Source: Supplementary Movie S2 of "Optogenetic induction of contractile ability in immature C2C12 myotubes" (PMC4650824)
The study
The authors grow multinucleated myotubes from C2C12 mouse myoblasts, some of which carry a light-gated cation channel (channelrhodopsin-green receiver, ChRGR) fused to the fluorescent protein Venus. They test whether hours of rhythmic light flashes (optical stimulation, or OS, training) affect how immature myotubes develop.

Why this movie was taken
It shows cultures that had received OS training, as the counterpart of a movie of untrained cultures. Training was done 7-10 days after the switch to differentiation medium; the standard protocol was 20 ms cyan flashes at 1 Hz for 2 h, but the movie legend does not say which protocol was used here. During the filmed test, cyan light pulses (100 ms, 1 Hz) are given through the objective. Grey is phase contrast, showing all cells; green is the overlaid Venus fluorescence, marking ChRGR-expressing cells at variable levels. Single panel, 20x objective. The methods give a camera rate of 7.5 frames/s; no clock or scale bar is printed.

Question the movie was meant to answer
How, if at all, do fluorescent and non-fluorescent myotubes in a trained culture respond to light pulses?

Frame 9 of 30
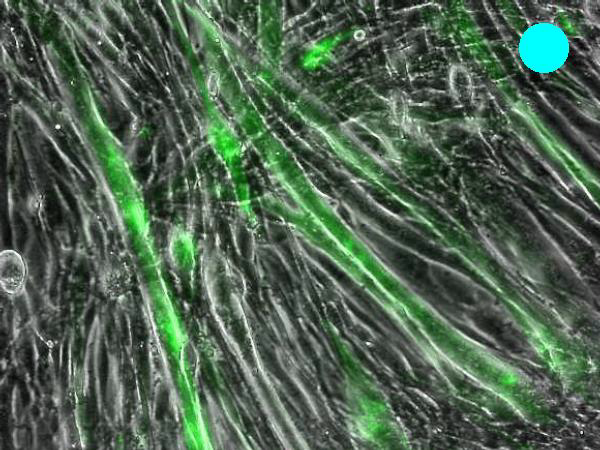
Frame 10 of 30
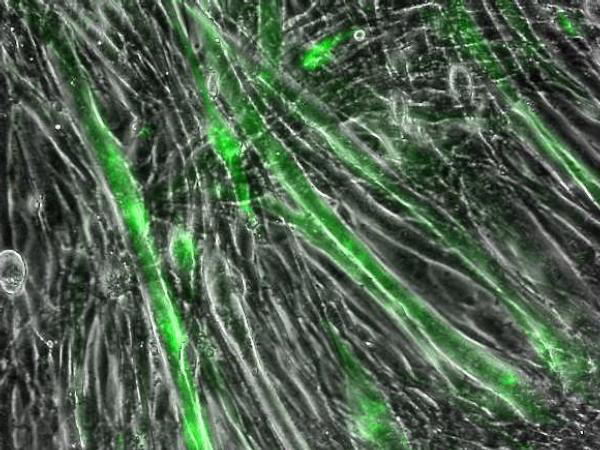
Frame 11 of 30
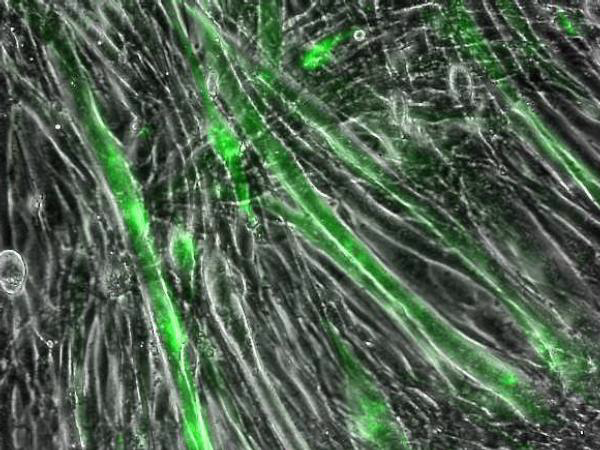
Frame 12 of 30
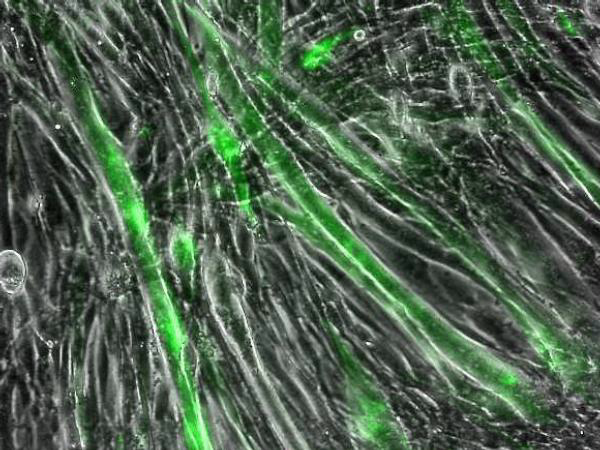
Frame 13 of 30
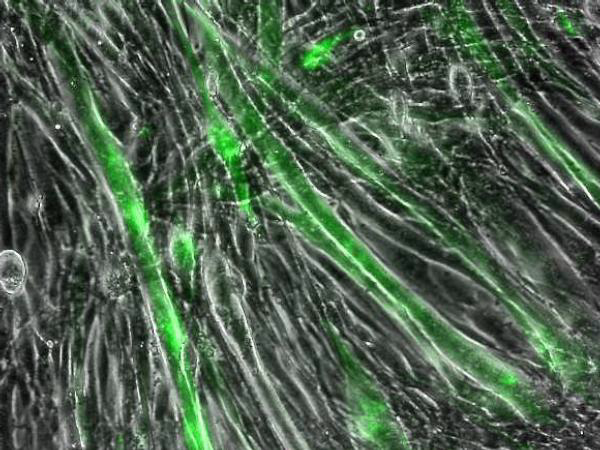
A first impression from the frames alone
The 'forked cell' may be two apposed myotubes with different strength, or one incompletely integrated cell. Frames: a phase-bright line runs along the trunk, and the notes report larger displacement on the fork limb's side, where Venus is fainter, with less in the brighter half. The pattern repeats after both flashes. Inference: the border could be a real membrane between two myotubes, so the fainter one does most of the work and the brighter one is partly dragged. It could instead be a late fusion in which two myofibril sets share cytoplasm but not maturity. The choice changes who counts as the responder and whether excitation crosses the border.

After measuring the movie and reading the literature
Forked muscle cell is probably two touching cells
In one forked, light-responsive muscle cell, the fainter side shortens strongly at each of two flashes while the brighter side moves only about a fifth to a quarter as far over most of their contact, which suggests two cells side by side, although no membrane stain was made to prove it.

No membrane, dye or half-illumination test exists for this movie, so whether the forked green myotube is one cell or two is inferred from shape and motion, in one pair and two flashes.

The unequal motion itself is seen. When the image is straightened along the bright axial line, two parallel tubes touch along a trunk and part at both ends. After each flash the fork limb, the fainter side, shortens towards a point in its upper part, by about 6 px at its upper end and 8-9 px lower down, a strain near 9%. The brighter side moves about 2 px, a strain near 2%. The limb moves more in 8 of 12 measurable columns, after both flashes. The exceptions lie at its stationary point and near its lower end. Rest noise is below 0.1 px, and an imposed 4 px shift is recovered.

Two measurements soften the two-cell reading. The bright line travels with the limb, and motion fades over 4-10 px on its brighter side, less sharply than at the limb's other edge. Around x=45-79 some matches inside the brighter tube give 4-8 px, with almost equally good alternatives, and I could not resolve them. Separate ends, unequal strain and different relaxation still favour two apposed cells, at about 78%.

Whether the brighter tube contracts is undecided. It relaxes earlier than the limb beside it, keeping about half its displacement when the limb keeps over nine tenths, and some upstream points move too. But passive pulling by the adjacent limb plus the limb's faster middle reproduces its time course with R2 0.88-0.92. I give its own twitch about 45%.

Frame 11 is a torn, misplaced frame assembled from frames 18 and 19. Comparing the two twitches through it would create a false match; without it the repeat holds. The untrained movie barely moves and cannot test repetition.

The source paper reports that about a quarter of trained fluorescent myotubes contract, at variable brightness, and Fig. 5B shows dim responders beside bright, still ones. Figs 1, 2, 3 and 6 do not show this pair. A later study maps optogenetic myotube motion by velocimetry and notes uneven contraction along a cell; I found nothing on such pairs. Unequal neighbours are ordinary in cultures of mixed maturity. What remains is a caution for this pair: difference imaging alone would not separate drag from a weak twitch. Interest is low.

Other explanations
1. One cell or a late fusion with two unequal myofibril sets, about 19%. For: shared stationary point, Venus on both sides, graded transition. Against: 6-7 px difference across one narrow trunk, separate ends.
2. Sub-hypothesis, silent bright tube purely dragged, about 55%. For: proportional profile and the two-source passive fit. Against: coupling ratio falls from 0.25-0.27 to 0.12-0.16, local-only coupling fits worse (R2 0.70-0.75), residual above noise.
3. Measurement artefact, below 3%. Synthetic shift recovered, rest sd <0.1 px, the far band beyond the brighter tube at most 0.25 px.
4. False repeat from duplicated frames: real for frame 11 only; result stands without it.
5. The limb lies over or under the bright tube: not excluded in 2D; it would still be two cells.

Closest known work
Nearest opened: PMC4650824 (source): same movie; reports that a minority of fluorescent myotubes contract, at variable brightness. Left as new: only the side-by-side motion measurement of this one pair.
PMC10427763 (opened, passages): optogenetic myotube contractility by PIV, noting heterogeneous contraction along the cell. Same measurement; no apposed-pair or drag analysis in the passages read.
PMC3534077 (opened, passages): electrically paced C2C12, about 80% contract. Similar unequal response, not pairwise.
PMC4574010 (opened, passages): spontaneously contracting porcine myotubes; no pair analysis in passages read.
PMC7854756 (abstract only): TGF-beta inhibition promotes branching between myotubes, so a real fused fork is a live alternative.
PMC5593883 (abstract only): optogenetic targeted activation of calcium transients in C2C12, an approach that could test excitation crossing the border.

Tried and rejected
- Dense TV-L1 flow: smooths the border, not used to judge the step.
- My first claim that the step is as sharp as the limb's outer edge: withdrawn after 2-px row profiles.
- My first lean (55%) to a bright-side twitch: lowered after the passive two-source fit.
- Frame 11 as an independent time point: rejected.
- Venus brightness as predictor of motion: Spearman r = 0.12 across green pixels; the bright left myotube moves a median 0.31 px. No general inverse rule.
- Matches at the search limit (12-13 px) or low correlation: not used. The ambiguous x=45-79 values are reported but not resolved.
- Eight literature searches found nothing on such pairs; weak evidence of absence.

